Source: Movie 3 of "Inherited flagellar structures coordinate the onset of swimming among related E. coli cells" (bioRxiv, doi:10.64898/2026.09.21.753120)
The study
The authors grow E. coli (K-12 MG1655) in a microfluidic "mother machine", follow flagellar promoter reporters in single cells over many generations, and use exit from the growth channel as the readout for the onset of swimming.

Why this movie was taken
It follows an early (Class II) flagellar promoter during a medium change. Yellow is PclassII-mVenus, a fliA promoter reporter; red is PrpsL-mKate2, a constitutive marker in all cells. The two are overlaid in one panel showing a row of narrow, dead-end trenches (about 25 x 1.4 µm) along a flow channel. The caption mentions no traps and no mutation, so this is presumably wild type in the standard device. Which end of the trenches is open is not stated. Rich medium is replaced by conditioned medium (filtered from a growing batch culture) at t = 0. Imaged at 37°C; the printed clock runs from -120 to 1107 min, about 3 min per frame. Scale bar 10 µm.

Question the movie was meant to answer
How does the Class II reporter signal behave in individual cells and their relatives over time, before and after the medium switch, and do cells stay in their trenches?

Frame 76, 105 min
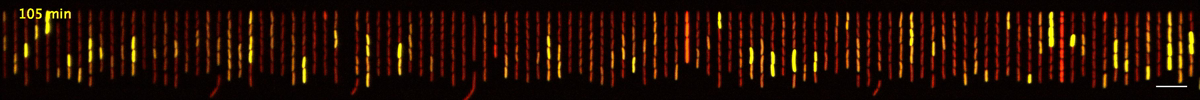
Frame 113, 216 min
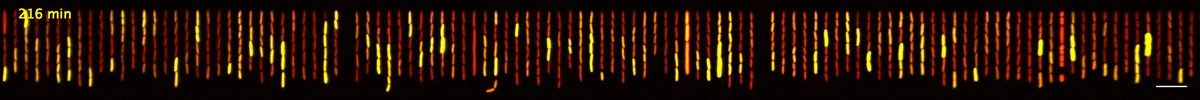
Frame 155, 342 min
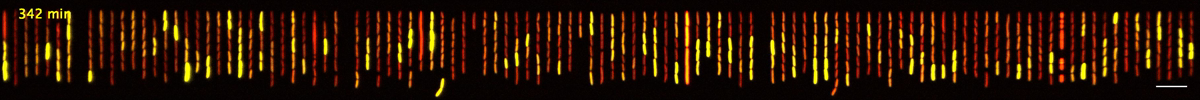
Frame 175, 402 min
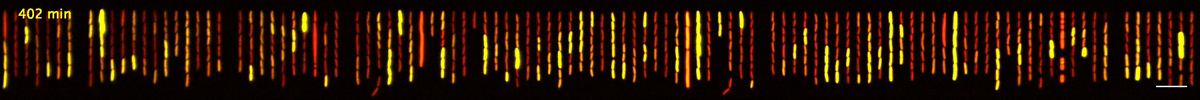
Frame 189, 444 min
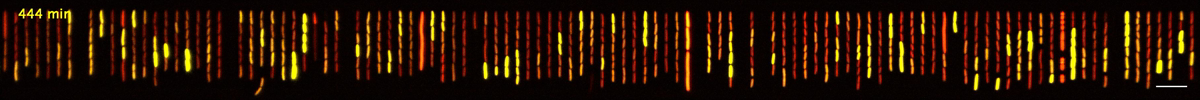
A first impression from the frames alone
Most strong Class II pulses end without exit, but nearly all whole-file exits follow one. By the notes' counts, 20 of 22 emptied trenches had an intensely Class II-high dead-end cell shortly before emptying. Only about one in ten of roughly 150-215 strong mother-cell pulses ended in whole-file loss, with a similar share in large partial loss. This looks like a necessary but insufficient gate. From established knowledge, FliA stays inhibited until FlgM is exported through a finished hook-basal body, so a second threshold could filter pulses. That the filter sits at this step is inference. Pulse height and duration do not obviously separate leavers from stayers, because some files stayed bright for about an hour and remained.

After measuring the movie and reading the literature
Strong early flagellar pulses rarely empty trenches
In this one movie most bright bursts of the early flagellar reporter in the cell at the dead end ended with the cell still there, yet 19 of 21 trenches that emptied had such a burst just before, and brighter bursts ended in departure more often, as the source paper itself reports.

When E. coli is moved into conditioned medium, the early (Class II) flagellar promoter fires in bursts. The first reader noticed that most bright bursts in the dead-end cell come to nothing, while nearly every trench that empties had one shortly before. That count holds in this one movie. Of 21 whole-file losses, 19 had a strongly yellow dead end within the previous 42 minutes, against 13.4% of comparable windows elsewhere. The two exceptions were long red filaments that crept toward the channel. Two sparse stub trenches that also went dark were left out; with them it is 19 of 23. Of 183 cleaned bright pulses, 19 ended in whole-file loss, 24 in large partial loss, 124 stayed and 16 were unresolved.

What the pixels cannot show comes next. 'Necessary' and the cause are untested here: Movie 3 has no mutant, no Class III reporter and no basal-body marker.

One part of the reading is wrong. Height does separate leavers from stayers once display clipping is eased by summing across the trench: AUC 0.89, interval 0.80-0.96, with loss rising from 0 of 39 to 7 of 22 by bin. Against a hard gate, 15 of 22 of the brightest pulses did not empty the trench. Trench position alone gives 0.64, so some of the height effect could be positional. Duration and integral are weak here (0.63, 0.66) but shortened by exit. FliA feedback on its own promoter may also raise leavers' peaks.

Movie 4, with both reporters, agrees in part: 9 of 9 mother Class III rises followed strong Class II, and Class III accompanied 10 of 60 pulses at a low cut but 7 of 11 at a high one. So failure is usual only when moderate pulses are included, and duration predicts there too (0.71-0.79). In Movie 2, 6 of 6 emptied trenches had raised Class III before, without a base-rate control.

The finding is the paper's own. Fig S5 is titled 'Most Class II pulses are not followed by motility' and plots 3.4% success; Figs 2F and S6C-D plot the steep height dependence; the text says every wild-type exit followed Class III. Its FliM foci, delta-flgM and delta-fliC data carry the mechanism. Nothing on the main claim is new. What remains is a caution from two events: filament loss might enter a mother-count readout.

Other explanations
(1) Chance overlap of common pulses with random losses: very unlikely, 19 of 21 against 13.4%; about 0.02.
(2) Passive loss by flow or filamentation: fits the 2 of 21 low losses by shape; does not readily explain the other 19, where some bright cells move about inside the trench before leaving. As sole cause under 0.05; as a minor contributor likely.
(3) Height is partly a consequence: freed FliA boosts its own promoter, a feedback the paper describes. For: AUC climbs from 0.74 (24 min) to 0.85 (60 min). Against: early signal already separates. Not excluded; about 0.35 that it contributes materially. The decisive test, a simultaneous Class III reporter in exiting cells, is not in this movie.
(4) Height is unrelated to outcome (the first reader's view): rejected, AUC 0.89 (0.80-0.96).
(5) Position, focus or illumination: x alone gives AUC 0.64, start time 0.56. Smaller than height, but I did not fit both together; may inflate the height AUC slightly.
(6) A bright deep cell pushes unready neighbours out: mixed files seen in kymographs, stated in the paper. A lost file is therefore not a count of swimmers.

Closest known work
Nearest paper OPENED: the source preprint 10.64898/2026.09.21.753120. Same: most Class II pulses fail, exits follow a rise, a second step at FlgM and basal bodies, same readout. Differs from the reader: peak height does separate outcomes. It already holds dual reporters, delta-flgM and delta-fliC. Left as new: nothing on the main claim; only the filament note under novel_case.
Its ref 7 is cited for earlier reports of Class II pulses without Class III in non-motile E. coli; I tried PMC7002133 and a DOI recalled from memory and neither could be read, so that work is NOT compared.
Seen as search openings only, not opened: PMC7909444 (Salmonella flagellar and SPI-1 bistability; ON/OFF states, no exit readout in what I saw), PMC7549644 (OmrA/OmrB and FlgM), PMC5259725 (growth rate and flagellar number).

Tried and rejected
Halo at +/-3 px as an unclipped proxy (AUC 0.76-0.81), replaced by width-summed signal, which gave a higher AUC; this choice was made after seeing both. One false second pulse at x~859 removed. Early rise slope AUC 0.68-0.78. A check ended in a code error after its main table; the rest was rerun in a check. Not done: single-cell segmentation, growth-corrected promoter activity, a joint model of height and position, base rates for Movies 2 and 4, counts in Movies 1 and 9.

